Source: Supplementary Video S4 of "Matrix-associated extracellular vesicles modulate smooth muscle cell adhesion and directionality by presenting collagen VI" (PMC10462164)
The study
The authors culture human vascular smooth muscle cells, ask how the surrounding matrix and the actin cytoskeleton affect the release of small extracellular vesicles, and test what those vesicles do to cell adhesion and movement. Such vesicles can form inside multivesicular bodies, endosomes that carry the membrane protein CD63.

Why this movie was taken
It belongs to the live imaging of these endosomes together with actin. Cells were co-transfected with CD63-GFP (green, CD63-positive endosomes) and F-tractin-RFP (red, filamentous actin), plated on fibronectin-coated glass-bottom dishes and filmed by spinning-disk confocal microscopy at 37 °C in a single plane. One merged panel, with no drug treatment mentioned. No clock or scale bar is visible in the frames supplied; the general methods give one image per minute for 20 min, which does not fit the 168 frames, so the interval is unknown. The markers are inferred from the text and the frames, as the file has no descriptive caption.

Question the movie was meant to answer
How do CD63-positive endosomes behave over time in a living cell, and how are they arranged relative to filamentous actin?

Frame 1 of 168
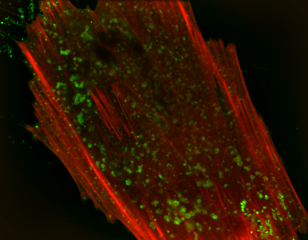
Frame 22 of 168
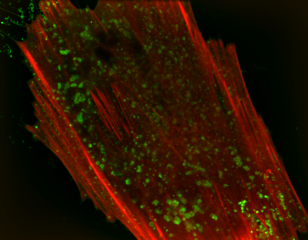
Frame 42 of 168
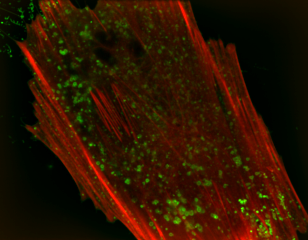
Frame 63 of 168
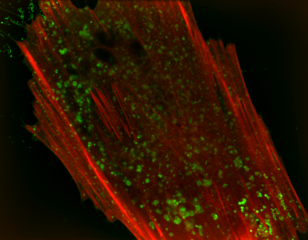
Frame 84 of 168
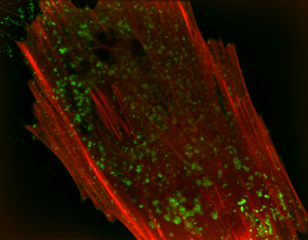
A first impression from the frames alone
One small CD63 endosome is carried a long, winding way at the head of an F-tractin comet tail. Seen: a faint CD63 punctum gains F-tractin around frame 5 and leads a curved tail that loops around frames 20-24 and runs to the corner by about 63, while larger CD63 bodies it passes stay behind. The tail fades in a few frames and the stress fibres persist. Known: endosome comets driven by Arp2/3-type nucleation occur in other cells, though endosomes usually travel on microtubules. Inference: a nucleator is switched on for this one endosome and not its neighbours. This gives actin a propulsive role on CD63 membranes in an untreated smooth muscle cell, separate from tethering or blocking by bundles. The selectivity is unexplained: damage to the membrane, a distinct maturation state or an autophagosome-related identity are all possible.

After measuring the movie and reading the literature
Actin tail pushes one endosome around a cell
In one human vascular smooth muscle cell, one small CD63-marked endosome out of several hundred travelled a long looping path at the front of a fading actin tail, parked when the actin dimmed and moved again when it brightened; the source paper already shows this ride as its example of an endosome pushed by actin.

What cannot be tested comes first. This is one comet in one cell, with no nucleator, microtubule or identity label and no inhibitor. What switched the actin on, and why here, is open.

What is seen is clear. Among about 660-690 CD63 puncta per frame, one faint punctum near the lower right edge gains F-tractin at frame 5, and a bright streak grows behind it. It turns inward, hooks at frames 20-24, doubles back, turns again near 40 and runs to the corner, arriving about frame 67. Over its straightest 17 frames it moved 42.5 px; the largest displacement in 635-683 other puncta was 10-13 px, with a linker that can miss fast ones.

CD63 is at the tip. The average of 57 moving frames shows one green spot about 1 px ahead of the red and none along the tail. Singly, it is clear in 46 of 61 frames and ambiguous in 14, where other CD63 lies on the path. The tail stays where laid and fades in about 12 frames.

The best evidence for pushing comes at the corner. The endosome parks for frames 67-77 as red falls; red rises from 76, and it backs away about 11 px with the red behind it. It is still once the red is gone. Three measurements temper this: red was never zero while parked, it crept about 2 px in frames 87-90 with almost no red, and during the long run speed did not follow tip brightness (rho 0.17, n=60).

I conclude that actin assembly pushed this endosome, about 90% likely, with motor transport the main rival. Branched Arp2/3 actin is an inference from the paper's other cells, which show ARPC2 and cortactin at F-actin spots.

The finding is the source paper's own. Its text describes CD63 endosome propulsion by an F-actin tail, calls it rare, and cites Video S4 and Fig 2C. Fig 2C boxes this corner and its insets are this comet's last run. Matching them suggests about 2 s per frame and roughly 0.5-0.6 um/s, both estimates.

No other movie pairs CD63 with actin; the ARPC2 movie has moving spots but no long comet. The nearest independent paper I opened has JMY/LC3 vesicles in U2OS cells riding F-tractin-labelled comets and stopping with CK666. What is left is the full path and one stall and reversal: a small refinement.

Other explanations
1. Microtubule-motor transport with passive actin (about 6%). For: usual mode; about 2 px of motion in 87-90 with no red; speed not scaling with tip brightness. Against: tail stays put and decays, sharp turns and loops, restart with red behind. Untested: no microtubule label.
2. Intracellular pathogen-like particle with an actin tail (about 2%). For: shape and looping. Against: CD63 at the tip and a CD63 punctum there before ignition. A CD63-wrapped particle is not excluded.
3. Chance overlap or bleed-through (<1%). Against: tip-only green in the average, 46 of 61 frames clear, and green visible before and after red.
4. Myosin pull on existing filaments (about 1%). Against: red is new at each point of the path.
Modifier, not an alternative: overexpression. F-tractin can bundle actin at high expression (abstract only, PMC11809415), and could alter frequency or tail shape.

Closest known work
PMC10462164 (source; opened): same cell, same event, same reading of propulsion. Left over: the full track and the single stop/restart.
PMC6314544 (opened in passages): nearest independent paper. In U2OS cells JMY/LC3 vesicles ride F-tractin-labelled comets at about 0.3 um/s, some JMY puncta have no tail, and CK666 stops movement. Same kind of selective vesicle rocketing, with the inhibitor test missing here; differs in cell type and marker.
PMC3236215 (abstract only): comets induced by Listeria or PIP5K; induced, not endogenous.
PMC6199335 (abstract only): cortactin in vesicle release from cancer cells; no comet in the abstract.
Xenopus egg endosome tails: known only through the source paper's citation; not opened.

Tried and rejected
Bleed-through and chance overlap: rejected by motion-aligned average with same-place control and frame-by-frame count.
My earlier 'all 57 frames' claim: withdrawn. That box takes neighbours; the stricter count is 46 clear, 14 ambiguous, 1 unresolved.
My earlier 'movement tracks actin, on and off': narrowed to the corner phase; no speed-brightness relation during the long run.
Splice, bleaching, saturation: not found.
Other comets here: the red transient map finds only this comet, its restart and the flare from 158; other peaks weak; a 25-frame median baseline could miss slow tails.
Long comet in the ARPC2 movie: not found.
First null-statistics script failed at an image edge, rerun with margins.

